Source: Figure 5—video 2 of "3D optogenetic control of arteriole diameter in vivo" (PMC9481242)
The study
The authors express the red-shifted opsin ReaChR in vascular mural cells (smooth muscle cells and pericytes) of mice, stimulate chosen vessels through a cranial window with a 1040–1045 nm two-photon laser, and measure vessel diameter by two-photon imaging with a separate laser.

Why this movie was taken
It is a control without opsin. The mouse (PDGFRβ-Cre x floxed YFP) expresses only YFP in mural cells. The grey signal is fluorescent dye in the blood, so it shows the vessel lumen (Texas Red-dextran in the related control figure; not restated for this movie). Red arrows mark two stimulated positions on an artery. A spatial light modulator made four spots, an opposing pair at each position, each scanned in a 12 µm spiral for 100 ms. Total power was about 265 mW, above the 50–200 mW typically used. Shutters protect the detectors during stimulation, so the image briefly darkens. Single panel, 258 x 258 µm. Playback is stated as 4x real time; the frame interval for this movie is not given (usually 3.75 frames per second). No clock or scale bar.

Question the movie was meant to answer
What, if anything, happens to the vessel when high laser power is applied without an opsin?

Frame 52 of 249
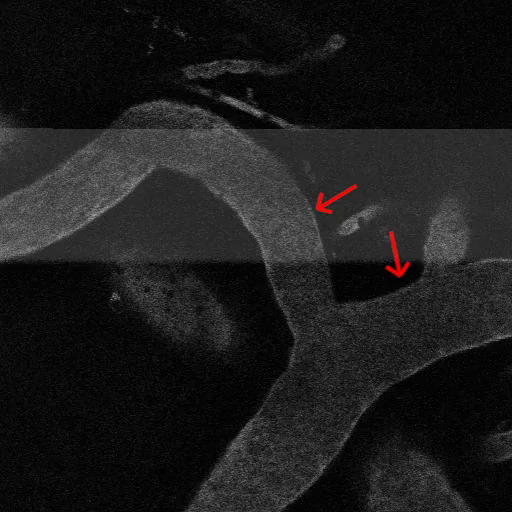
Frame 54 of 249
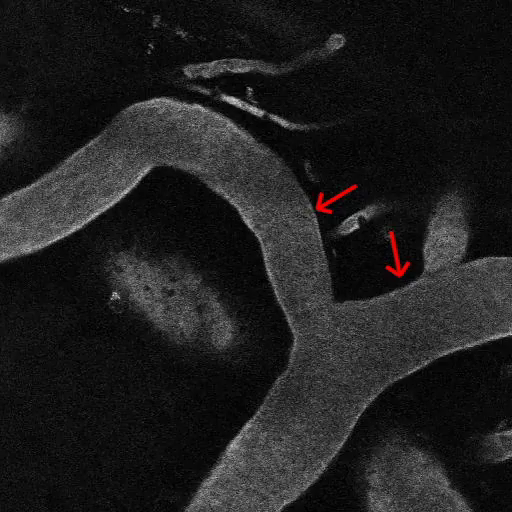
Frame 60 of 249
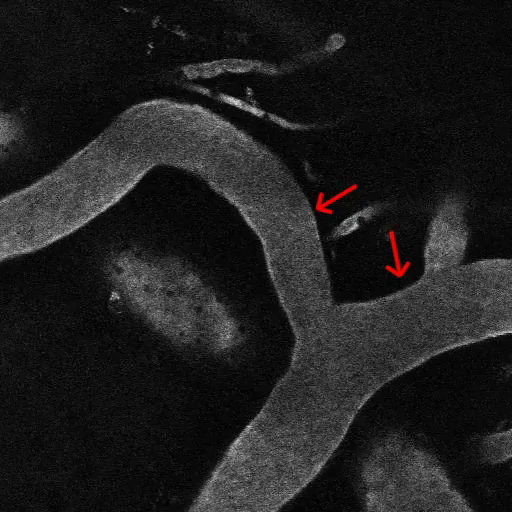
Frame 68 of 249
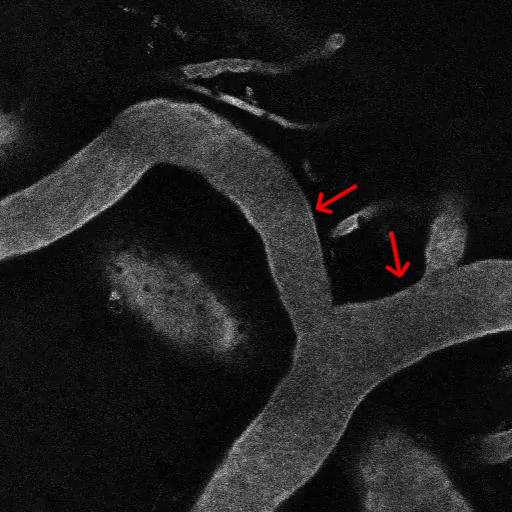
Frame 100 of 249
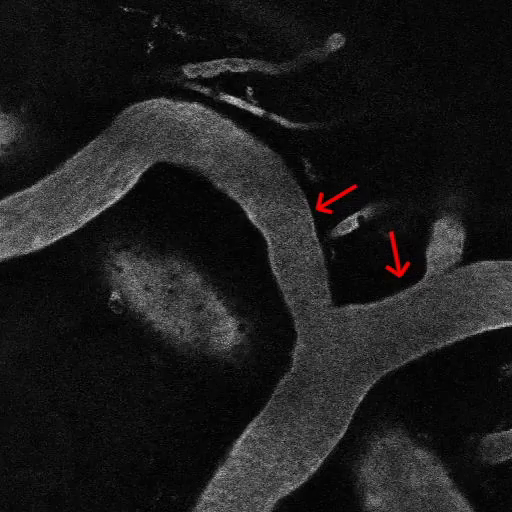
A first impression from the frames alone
An opsin-free artery contracts within about a second of one pulse and stays contracted. Seen: calibre is flat through frame 50, the pulse falls at frame 52, narrowing is clear by frame 60, and the notes measure about 16-18% at the targets near frame 100. The first target is still about 14% narrowed at frame 248. The dye edge stays sharp and no haze appears. Inference: these mural cells carry no light-gated channel, so heating or nonlinear absorption probably raised calcium or mildly injured cells. The speed suits ordinary smooth muscle activation, so narrowing alone would not prove opsin activation at this power. This answers the control question and may also be a route to opsin-free arteriole control. One pulse in one vessel cannot exclude a coincidental event.

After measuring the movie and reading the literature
Strong laser pulse constricts an opsin-free brain artery
A single strong laser pulse made one mouse brain artery with no light-sensitive protein narrow within about a second and stay narrow for the rest of the movie, as the paper's own caption already says can happen.

What is untested comes first: no file measures calcium, temperature or membrane damage, and there is no sham pulse or z-stack. The mechanism is inferred.

The observation holds. A pial artery without opsin narrows after one 100 ms, ~265 mW two-photon pulse (one vessel, one pulse). Diameter, measured across the vessel at many positions, is flat beforehand (frame SD about 0.5%), begins to fall within two images of the pulse, and passes five SD by 0.5-0.65 s near the targets. Near frame 100 the targets are narrowed by 14.7% and 18.3%; some 26 s after the pulse by 13.7% and 11.5%. Times assume the usual 3.75 frames per second. The untargeted trunk narrows by up to 13% and partly recovers; the far upstream limb by only 4-5%.

A focus change is unlikely to be the main cause, because distant capillaries barely move. But a small vessel and a side branch near the targets shift by 1.3-1.8 px, the side branch loses 38% of its bright area and probable veins enlarge. Local tissue movement is real.

The other movies tie the narrowing to high power. The same vessel at ~200 mW changes by about 1% at most. A second opsin-free vessel narrows to about -30% at ~280 mW and does nothing at ~200 mW. So narrowing followed 2 of 2 high-power movies and 0 of 2 at ~200 mW. Against a general rule, the larger target in the 280 mW movie changed by only 1-2% after the first pulse, and the supplement shows another control vessel unmoved up to 330 mW over six spots.

In the 280 mW movie blebs form at the target and dye leaks after later pulses. This favours local injury followed by active contraction. In the assigned movie no bleb or leak is visible, so injury there is inference, and reversible stimulation remains possible. The suggested opsin-free control method is not supported: recovery was incomplete and the companion vessel was damaged. A ReaChR vessel at ~200 mW reached a similar peak, but focally and with near-full recovery; amplitude and speed alone cannot identify opsin action at very high power.

The source paper says this in essence: its caption reports widespread constriction and damage independently of opsins, and its text limits the opsin-specific claim to below 200 mW. Its control figure plots only null responses, so what is left as new is the size and time course in one vessel. Light acting on opsin-free arterioles is known with the opposite sign, and laser injury followed by constriction is known for brain capillaries. The finding is real and ordinary: it is what this movie was published to show.

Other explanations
(1) Coincidental vasomotion: about 2%; flat 25-image baseline, onset within two images of the pulse, repeat in video 3, absence at 200 mW. There is no sham trial. (2) Focus shift as the main cause: about 3%; far capillaries are stable and losing 18% of the chord of a 43 µm vessel needs about 12 µm of defocus (geometry). Local movement near the targets does occur (up to 1.8 px) and may contribute. (3) Reversible photostimulation of smooth muscle without injury: about 20-25%; for it, no visible damage and partial recovery of the trunk; against it, blebs in the sister movie and incomplete recovery. (4) Passive pressure fall or heat shrinkage: about 3%; segments differ in size and time course and narrowing builds over seconds. (5) Light-driven relaxation as in naive mice (PMC5290324): opposite in sign.

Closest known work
Nearest: PMC9481242 (source, opened): the same event, stated in words; only the measurements are added here. PMC5290324 (opened): light alone acts on arteriolar smooth muscle in naive mice, but lowers calcium and dilates. PMC11406265 (opened): two-photon injury of brain capillaries causes constriction within 10 min and chronic upstream constriction; target, bleeding and time scale differ. PMC2324012 (opened): femtosecond laser raises calcium and then contracts osteoblast-like cells in culture; no vessel. PMC3665593 (opened): femtosecond rupture of rodent arterioles; no constriction result in the passages read. PMC10933676 (search result only): opsin-free femtosecond receptor activation. Earlier label-free femtosecond contraction of arteries is a lead from memory; searches did not return it.

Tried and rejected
Travelling wave from the targets: onset differs by one or two images (0.5-1.1 s) and extrapolated onsets scatter from -0.18 to 0.26 s with no order in distance; no speed can be claimed. Clean ordering of peak times: rejected, upstream limb values scatter from 4.5 to 13 s. Blebs or leakage as in video 3: none in plane. ReaChR comparison (source Video 4): focal, up to -20.7%, largely recovered, 1 vessel. Figure 5-video 1 (ReaChR, ~230 mW): noisy -2 to -7% and then apparent widening as the wall is disrupted; not used. Diameters after the second pulse in video 3 and positive values at its bleb site (+8%) are corrupted by blebs and leakage.

